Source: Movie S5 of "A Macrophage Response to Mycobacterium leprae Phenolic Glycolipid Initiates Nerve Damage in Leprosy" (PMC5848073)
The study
The authors use transparent zebrafish larvae to study early interactions between mycobacteria, including the leprosy bacterium Mycobacterium leprae, macrophages and myelinated nerves in the spinal cord.

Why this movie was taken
It is a control without bacteria. An mbp:eGFP;mpeg1:Brainbow larva, 4 days post-fertilization, was injected in the spinal cord with PBS + 2% phenol red and imaged at once by confocal microscopy. Green is membrane-targeted GFP in myelinating glia (myelin), shown as the fluorescence image. Red is macrophages, shown as computer renderings of their surfaces, not raw fluorescence. Single panel. The paper's diagram of this region has a dorsal and a ventral tract of myelinated axons. A circle marks the injection site and arrows mark cells the authors point out. Scale bar 10 µm; the clock is relative (h:min:s), from 0:00:00 to 11:56:45.

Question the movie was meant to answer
Where are macrophages relative to the injection site and the myelin after an injection without bacteria, and does this change over about 12 hours?

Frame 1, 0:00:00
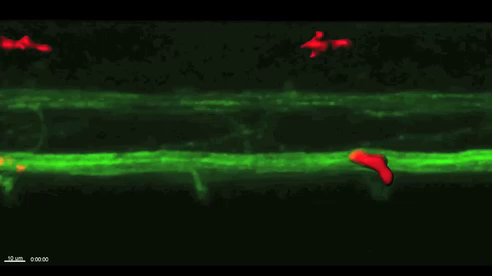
The spinal cord of this 4-day larva carries long axons in a dorsal and a ventral tract, which oligodendrocytes are wrapping in myelin to speed conduction. The mbp-driven membrane GFP outlines that myelin. It is stronger and denser ventrally, where, in zebrafish generally, large early-myelinated axons such as the Mauthner axon run. A faint cell with fine processes between the tracts is probably an oligodendrocyte, and short branches leaving the ventral tract are probably motor roots ensheathed by Schwann cells.

Macrophages patrol such tissue, clearing debris and responding to damage signals. Injecting PBS and phenol red wounds the cord without supplying bacteria, so this control asks how far the needle and fluid alone draw macrophages to the site or the myelin, and whether they stay.

At the start, macrophages are few and scattered. Branched surfaces lie dorsal to the dorsal tract, while one elongated cell, roughly 25 µm long, overlaps the ventral tract and extends below it near a probable root. Small rendered pieces also overlap that tract at the field's edge. Overlap in this view does not prove contact. Both tracts look continuous, with no obvious gap or macrophage cluster. No circle is visible yet, so distance from the injection site cannot be judged.

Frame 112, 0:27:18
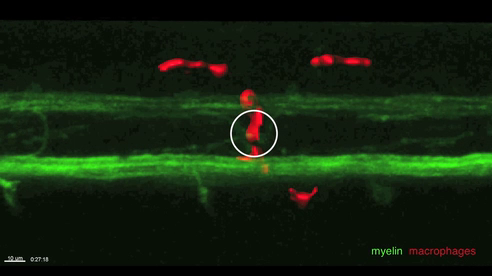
Macrophages are moving to the needle wound within half an hour, without any bacteria to attract them. By about 7 minutes two overlap the ventral tract. One, probably the elongated cell of the first frame, is already at the site's edge. The other, about 75 µm away, is probably the cell whose small pieces the authors' arrow marked; it crawls along the tract at roughly 10 µm per minute and reaches the site by 14 minutes. By 17 minutes macrophage surfaces fill much of the circle between the tracts, and now they stretch dorsoventrally through it, with parts overlapping both tracts. The separate pieces make cell number uncertain.

One dorsal macrophage has advanced roughly 80 µm along the cord toward the site, while the other mainly shifted ventrally. A further cell has appeared below the ventral tract.

Such convergence suggests guidance by damage signals, though which ones is open: in zebrafish fin wounds, macrophage recruitment needs calcium release but not hydrogen peroxide production or extracellular ATP [PMC8032883]. Macrophages probably used the ventral tract as a route rather than a target, since they left it for the wound. Both myelin tracts remain continuous.

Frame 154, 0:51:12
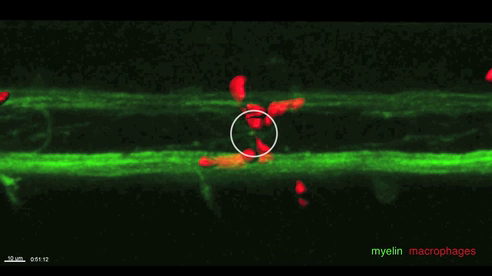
Macrophages are still being recruited to the sterile wound, and they now arrive from both the dorsal and ventral sides of the cord. The dorsal macrophage that had already advanced along the cord turns down to the dorsal tract beside the site by about 37 minutes. Another elongated macrophage then appears along the ventral tract at 0:44 and covers roughly 40 µm in under four minutes to reach the circle's edge. That speed supports the tract, or the space beside it, as a route.

Recruitment is selective: the other dorsal macrophage changes shape repeatedly without joining the cluster and is not seen at 0:51, too brief an absence to show that it left. The cell below the ventral tract barely moves, although at 0:44 a strand of surface briefly links it toward the wound.

The first arrivals have rearranged. One surface extends from the wound along the dorsal tract, and the circle's centre is clearer, with macrophages at its dorsal and ventral margins, probably probing and clearing damaged tissue. The small mbp-GFP spot uncovered there lies where the branched, probable oligodendrocyte lay at the start, so it is more likely that cell's body than myelin debris, and no uptake is visible. Both tracts remain continuous, so overlap brings no obvious myelin loss.

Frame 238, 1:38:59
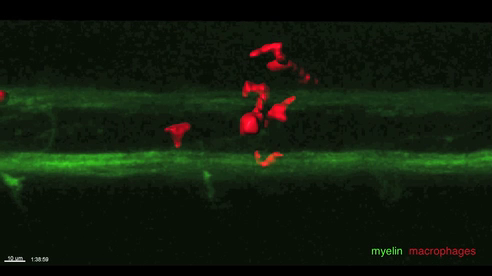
Macrophage traffic at the sterile wound has become a turnover: some cells stay while others visit and leave. The elongated macrophage that had just reached the site passes straight through along the ventral tract, about 100 µm between 0:51 and 1:04, then leaves the field, so its arrival was a passage rather than recruitment. Another comes in along the dorsal tract at a similar speed from 0:54 and reaches the wound by 1:08.

From 1:04, macrophages also gather dorsal to the cord directly over the wound, perhaps along the needle's path. One cell drops ventrally between the tracts but stops about 35 µm short, and another stays at a ventral root from 1:08 to 1:35. Branched surfaces at the wound suggest continued probing, probably sustained by damage cues or debris.

Almost all wound surfaces vanish at 0:58 and begin to return by 1:01 while myelin looks unchanged, so an absence of a few minutes can be a rendering loss. The probable oligodendrocyte uncovered then still has its radiating processes. At the end of the interval mbp-GFP drops by roughly a third in both tracts within one time step, more consistent with focus than with bleaching or myelin loss; both tracts remain continuous.

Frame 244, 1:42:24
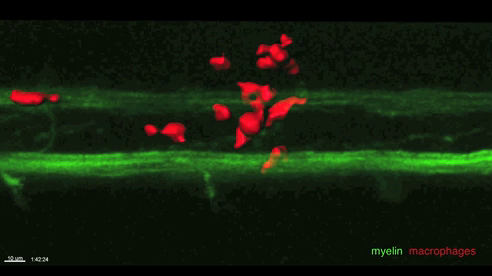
Macrophages at the sterile wound hold their positions while reshaping, and another cell enters along the dorsal tract. Its surface, barely visible at the field's edge before, now lies along the myelin with its leading end roughly 25 µm nearer the site after about three and a half minutes. The dorsal tract, or the space beside it, therefore probably also serves as a route.

At the wound, the rounded macrophage body stays put while a surface now extends from it toward the ventral tract, and its neighbour stretches along the dorsal tract, consistent with local probing. The macrophage 35 µm short of the site keeps its body in place but extends a process away from the wound, so it is not simply heading there.

The mbp-GFP signal sharpens in both tracts and fine processes between them reappear, so the earlier dimming was probably focus, not bleaching or myelin loss. The same recovery could enlarge macrophage surfaces, so the two new isolated pieces are not clearly recruits.

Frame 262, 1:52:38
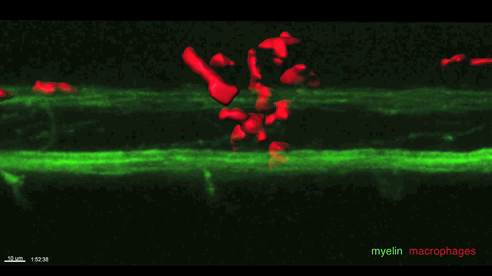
The sterile wound is still recruiting macrophages, but commitment to it differs from cell to cell. A large elongated macrophage comes in from dorsal to the cord by about 1:49 and reaches the dorsal tract beside the wound cluster, its front advancing about 25 µm in three and a half minutes. Its broad front and narrow rear fit directed crawling, perhaps still guided by damage cues.

The macrophage that had stopped short of the wound climbs to the dorsal tract by 1:46 and then probably travels away along it. The recent arrival on that tract first advances, then probably turns back, because the surfaces there shift away from the site together; identities are uncertain. The tract seems to carry traffic both ways. Another macrophage enters at the opposite end, dorsal to the cord.

Within the cluster, the rounded body stays while its neighbour retracts its extension along the dorsal tract, so local probing continues. Both myelin tracts remain continuous.

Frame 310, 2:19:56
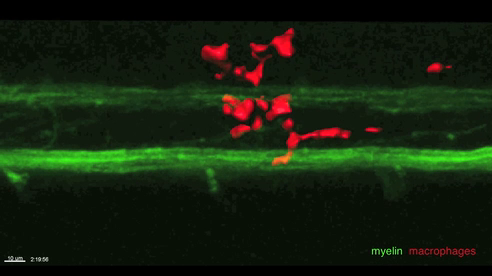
The macrophage response has settled into a persistent wound cluster, whose cells extend and withdraw processes more than they migrate. The large macrophage that reached the dorsal tract withdraws dorsally by 1:59, so its arrival, which I read as recruitment, was a brief visit. It then probably stretches toward a neighbour dorsal to the cord, and by 2:13 a surface reaches down from that group to the dorsal tract, probably renewed probing.

Between the tracts, the rounded macrophage stays in place while sending out and shortening a ventral process, probably sampling damaged tissue or debris. The ventral-tract macrophage remains compact until 2:13; by 2:19 a surface there enters the space between the tracts and reaches about 30 µm along the cord, away from the cluster. This could be that cell elongating or another joining it.

The traffic along the dorsal tract leaves view by 1:56, and the distant dorsal macrophage reshapes with little net approach, so damage cues may be weakening or local. Myelin remains continuous in both tracts.

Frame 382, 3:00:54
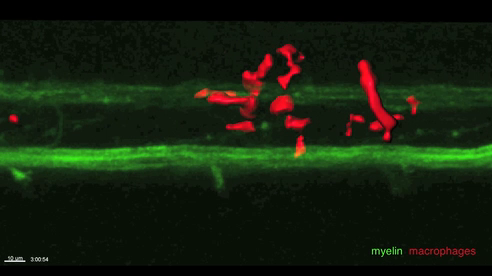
Macrophages at the sterile wound keep a stable core while others leave or stop elsewhere along the cord. The elongated surface beside the ventral-tract macrophage separates by 2:26 and moves roughly 25 µm farther from the wound, so it was probably a departing cell, not that macrophage elongating.

A large macrophage appears dorsal to the cord by 2:33, crosses the level of the dorsal tract by 2:47 and meets the departing cell's surface between the tracts. It later shortens, then stretches to nearly 40 µm, but its lower end remains about 40 µm from the wound cluster. Contact between the two cells or a local cue may hold it there, though it could lie at a different depth.

Within the cluster, the rounded body barely moves. The dorsal group sends a thin process toward it at 2:40 and by 3:00 has shifted partly onto the dorsal tract, while a cluster neighbour stretches along that tract. The small mbp-GFP spot persists without visible uptake, and both myelin tracts remain continuous.

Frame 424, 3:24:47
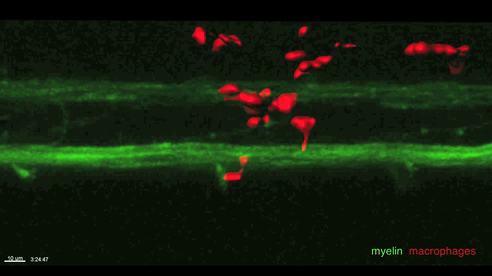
The wound cluster still exchanges cells with tissue around the cord, while its core stays put. The large macrophage I thought might be held between the tracts withdraws instead: its lower end pulls back about 20 µm by 3:04, and by 3:14 it lies dorsal to the cord, stretched parallel to it. Its neighbour goes separately, crossing to the dorsal tract and leaving view, so any contact between them was brief.

A dorsal macrophage reaches across the dorsal tract into the cluster at 3:11 to 3:14, then the dorsal surfaces separate from it again, probably a short probe. Another appears at the ventral root nearest the wound by 3:14 and remains for at least ten minutes, overlapping the ventral tract.

Within the wound, the most ventral macrophage repeatedly sends a process to the ventral tract, so surfaces I called a separate ventral-tract cell may partly be its tip. At 3:11 and 3:24 a macrophage surface partly covers the mbp-GFP spot, so its apparent dimming is probably masking rather than uptake. Both tracts remain continuous.

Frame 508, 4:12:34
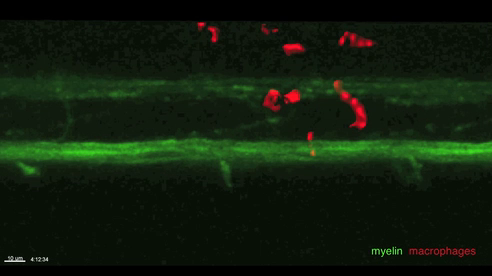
The wound cluster is thinning as the macrophage response shifts toward passing traffic. The surface stretched along the dorsal tract separates from the core by 3:31 as a large macrophage. It first draws about 30 µm away, then reverses and slides along the tract past the wound, covering about 65 µm between 3:38 and 3:48, and is leaving view by 4:02. It can be followed from step to step, so a cell that had stayed for hours can still depart along this route.

Another elongated macrophage appears by 3:45, spanning from the ventral tract toward the cord's middle, and holds there until 4:02. At 4:12 a similar surface reaches the dorsal tract instead, either that cell moving dorsally or a dorsal arrival. At 4:05 a dorsal macrophage reaches across the dorsal tract to the core, then withdraws by 4:09. The root macrophage is gone by 3:31, and one below the ventral tract comes and goes.

The rounded body remains beside a now ring-shaped neighbour, perhaps enclosing unlabelled debris. The most ventral cell is reduced to fragments near the ventral tract. A macrophage process lies against the mbp-GFP spot at 3:38 and withdraws, leaving it bright and joined to faint processes, as expected of a surviving oligodendrocyte. Both tracts remain continuous.

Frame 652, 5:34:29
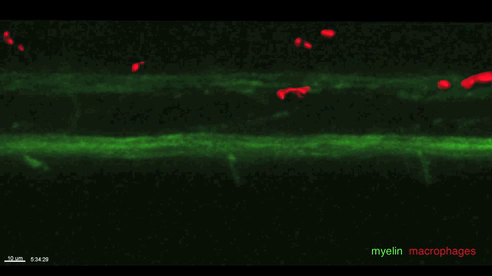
The wound cluster has shrunk to a single macrophage surface, so the injury now holds few cells even though macrophages still pass through. The ring-shaped cell opens and joins the rounded body by 4:26, so the ring was probably a transient fold rather than enclosed debris. The surface left by 5:07 could be one cell or two pressed together; by 5:34 it is a thin strip about 16 µm long under the dorsal tract.

The elongated macrophage crosses the cord ventrally. Its bulk moves down first at 4:26, trailing a thin piece; it overlaps the ventral tract by 4:29 and stays on or beside it, shrinking to a small piece by 5:03. A branched macrophage then appears near the ventral root about 45 µm away at 5:07 and lingers until 5:27. It could be the same cell only if that crossed in one time step, so a second cell is as likely. A dorsal macrophage reaches the remaining wound cell at 5:07 to 5:10, then is no longer joined to it, a brief contact or a merging of surfaces.

New macrophages enter along the dorsal tract, far from the wound. Fading damage cues could explain the thinning. The mbp-GFP spot persists and both tracts stay continuous.

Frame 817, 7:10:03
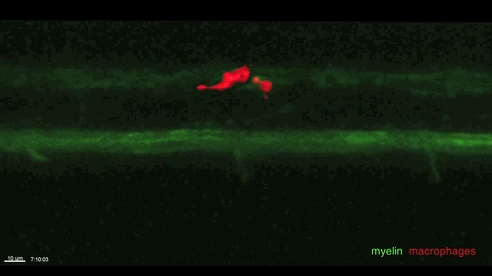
The wound's last resident macrophage has dwindled while a passing macrophage crosses the site, so the early cluster is effectively gone. The resident shrinks to a small rounded piece by 5:54 to 5:58, becomes a short oblique surface by 6:05 and two small pieces by 6:22, probably because it is leaving the imaged depth or withdrawing; nothing shows it dying.

A large macrophage, probably one from the field's edge, is on the dorsal tract by 6:25. It slides along the tract past the wound, about 125 µm in 34 minutes, then turns back: by 7:10 it is returning toward the site. It therefore neither stopped at the wound on its way nor kept one direction, and its elongated body supports the tract, or the space beside it, as a crawling route. A small surface appears exactly where the wound circle lay at 6:52, moves dorsally, and is under the dorsal tract by 7:10, perhaps a late visitor or the returning resident.

The macrophages dorsal to the cord are almost all gone by 6:39 as mbp-GFP dims in both tracts, so focus drift may hide some. The dorsal tract is now too faint to judge fine damage; the ventral tract stays continuous.

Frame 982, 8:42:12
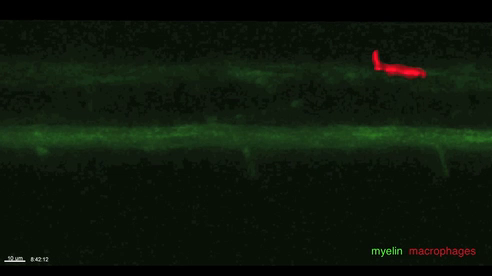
The cord has no resident macrophages left at the wound, and the response is now occasional patrol. The macrophage that had turned back on the dorsal tract retraces its route, passes the wound a second time at about 7:17 without stopping, and leaves by 7:33 at the side from which it came, at roughly 5 µm per minute. The small surface beside it at the wound is gone by 7:23. A few pieces show far dorsally until 7:40, and no macrophage is seen from 7:44 to 8:11. Myelin brightness hardly changes meanwhile, so sudden focus loss is unlikely to explain the gap, although faint cells could escape the rendering.

From 8:25 a macrophage in pieces, or two in file, moves along the ventral tract away from the wound's level, about 70 µm in 10 minutes, and is gone by 8:38, so this tract too still serves as a route. Another waits at the edge of the dorsal tract from 8:14 and then advances about 40 µm along it by 8:42; its upturned process probably probes tissue dorsal to the cord.

Where macrophages passed, the dorsal tract still shows mbp-GFP, so their passage left no obvious gap. The faint spot between the tracts also persists. Fading damage cues would fit this, but are not measured.

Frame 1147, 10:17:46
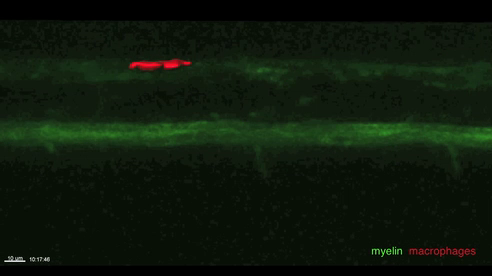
The cord remains in sparse patrol, and macrophages still follow the dorsal tract without rebuilding a cluster at the wound. The elongated macrophage seen there at 8:42 can be followed about 145 µm along the tract by 8:56, roughly 10 µm per minute, and has left the field by 9:02. It crosses the wound's level at about 8:47 without stopping.

Another macrophage works at the field's edge dorsal to the cord from 9:02 to 9:19, reaching down toward the dorsal tract at 9:06, and one does so again from 9:36 to 9:47, so this border is probed repeatedly. Small pieces between the tracts at 9:12 and 9:26 and at the ventral tract at 9:43 each last a single time step, brief visits or tips of cells at another depth. At 10:00 a new macrophage enters along the dorsal tract from the opposite edge and becomes the roughly 30 µm cell now stretched along it.

Weakened damage cues could explain this passage without retention. The mbp-GFP spot keeps its place relative to the roots, so it is probably anchored in tissue. The ventral tract stays continuous and brightens slightly, which favours depth drift over bleaching for much of the earlier dimming.

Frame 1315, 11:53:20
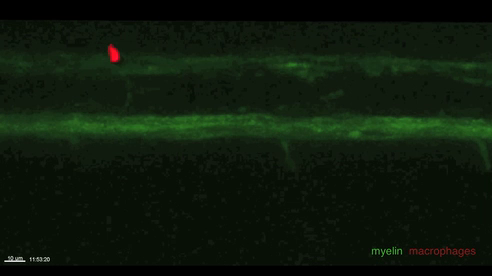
Twelve hours after a bacteria-free injection, the cord is still in sparse patrol, with no macrophage cluster rebuilt. The elongated macrophage on the dorsal tract travels about 145 µm along it by 10:48, roughly 5 µm per minute, and has left view by 10:58. It passes the wound's level at about 10:31 without lodging there, again favouring the tract, or space beside it, as a route.

A smaller branched macrophage appears dorsal to the cord at 10:51 and is at the dorsal tract by 10:55. A surface then lies just below that tract at 11:05, overlaps the ventral tract from 11:12 to 11:19 and is back toward the dorsal tract at 11:22, probably one cell crossing the cord and returning. It keeps close to a faint mbp-GFP process linking the tracts, perhaps a guide. At 11:26 an elongated macrophage is outside the cord dorsally, either this cell after leaving or a second one; it comes down to the dorsal tract by 11:32 and lingers there until 11:53.

The older mbp-GFP spot is elongated and moves with the roots, as expected of part of the oligodendrocyte seen at the wound from the start. A rounded spot becomes clearer in the ventral tract with no macrophage nearby; swelling or focus could explain it. Both tracts remain continuous.

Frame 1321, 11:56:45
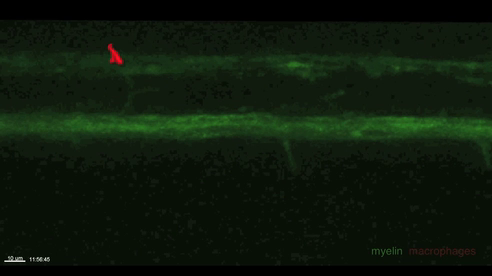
The last macrophage in view is probing rather than travelling. In under three and a half minutes its compact body thins and splits into two short ventral tips over the dorsal tract, while its dorsal end stays put. This probably reflects local sampling of the tissue surface; the rendering threshold could exaggerate the fork, and overlap does not prove contact with myelin.

The mbp-GFP process linking the tracts shows a side branch again, much like the one it carried in the first hours, so this structure has probably persisted rather than sprouted. The older spot between the tracts appears as a thin oblique strand, probably what remains in view of the oligodendrocyte at the wound. The rounded ventral-tract spot becomes less distinct, so focus now explains it better than swelling.

Over twelve hours, the sterile injection drew macrophages within minutes, held a cluster in the cord and dorsal to it for several hours, then left only occasional patrol. Both tracts remain continuous, so macrophage passage caused no obvious myelin loss at this resolution. Fading damage cues probably explain the dispersal, but were not measured.

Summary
Spinal cord injury without bacteria triggers a transient macrophage response around myelinated axons. Few macrophages are present at 0:00. By 0:07 one is at the injection site's edge, another reaches it along the ventral tract by 0:14, and by 0:17–0:27 macrophage surfaces fill much of it. More arrive from dorsal and ventral sides. Wound signals probably guide them, but are not measured; in zebrafish fin wounds macrophage recruitment needs calcium release, not hydrogen peroxide production or extracellular ATP [PMC8032883].

From about 1:00 to 4:00 a core stays at the wound, extending and withdrawing processes, while other macrophages visit and leave and a second group collects dorsal to the cord directly above. Rendered macrophage surface near the wound is greatest at about 1:40–2:30. The cluster thins from about 3:31, is down to one surface by 5:07–5:34 and has gone by 6:25; small late pieces visit until 7:20. No macrophages are seen from 7:44 to 8:11. Afterwards single cells patrol, often along the dorsal tract, until 11:56. Fading damage cues or departure to unimaged depths could explain the loss. The mbp-GFP myelin dims to less than half by about 9 h and then partly recovers, so depth drift contributes besides possible bleaching, but both tracts persist.

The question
The movie answers this partly. In the first half hour macrophages at the injection site lie mainly between the tracts and over the ventral tract. From about 1:00 the distribution shifts dorsally: within 20 µm of the wound along the cord, most surface lies over the dorsal tract, between the tracts and dorsal to the cord, with little on the ventral tract. At 1:40–2:30 macrophage surface per length of cord is roughly ten times higher there than elsewhere. One surface is left at 5:34, and only passing or solitary cells from about 6:25 to 11:56. Recruitment and dispersal are clear.

Their relation to myelin is less clear, because overlap of rendered surfaces does not show contact, and surfaces sometimes drop out for minutes (0:58). Macrophages cross or follow the tracts without obvious myelin gaps, and a probable oligodendrocyte inside the wound keeps its body and some branches until at least 4:30. The dim dorsal tract later hides fine damage. The tissue also shifts about 36 µm by the end.

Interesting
Elongated macrophages repeatedly follow the dorsal tract, in both directions, at roughly 4–10 µm per minute, and sometimes the ventral tract. One passes the wound, turns and passes it again (6:25–7:30). This is faster than the 1.5–2.7 µm per minute reported for spinal microglia in 3-day larvae [PMC4553390]. A companion movie, probably of an uninjected larva, shows a similar macrophage on this tract, so such patrol may not need a wound. I am fairly confident of the alignment, but not of the substrate. Continuous single-colour Brainbow tracking with a cord-surface marker, and myelin-deficient larvae, would test this.

Macrophages differ in commitment: a core stays for hours while others turn back or pass, some straight through the early wound (0:51–1:04). Different activation states or local cargo could decide who stays. I am moderately confident, since surfaces merge and split. Imaging tnfa and phagocytosis reporters in tracked cells, then adding a second wound after dispersal, would separate cell state from fading cues.

Macrophages appear at ventral roots several times (about 1:08–1:35, 3:14–3:24 and 5:07–5:27), and gather dorsal to the cord over the wound. Roots might be entry points or sampling sites, and the dorsal group might mark the needle's path. My confidence is low, because no complete passage through a root is seen. Three-dimensional imaging with vessel and cord-boundary markers, including uninjected larvae, would show where macrophages cross.

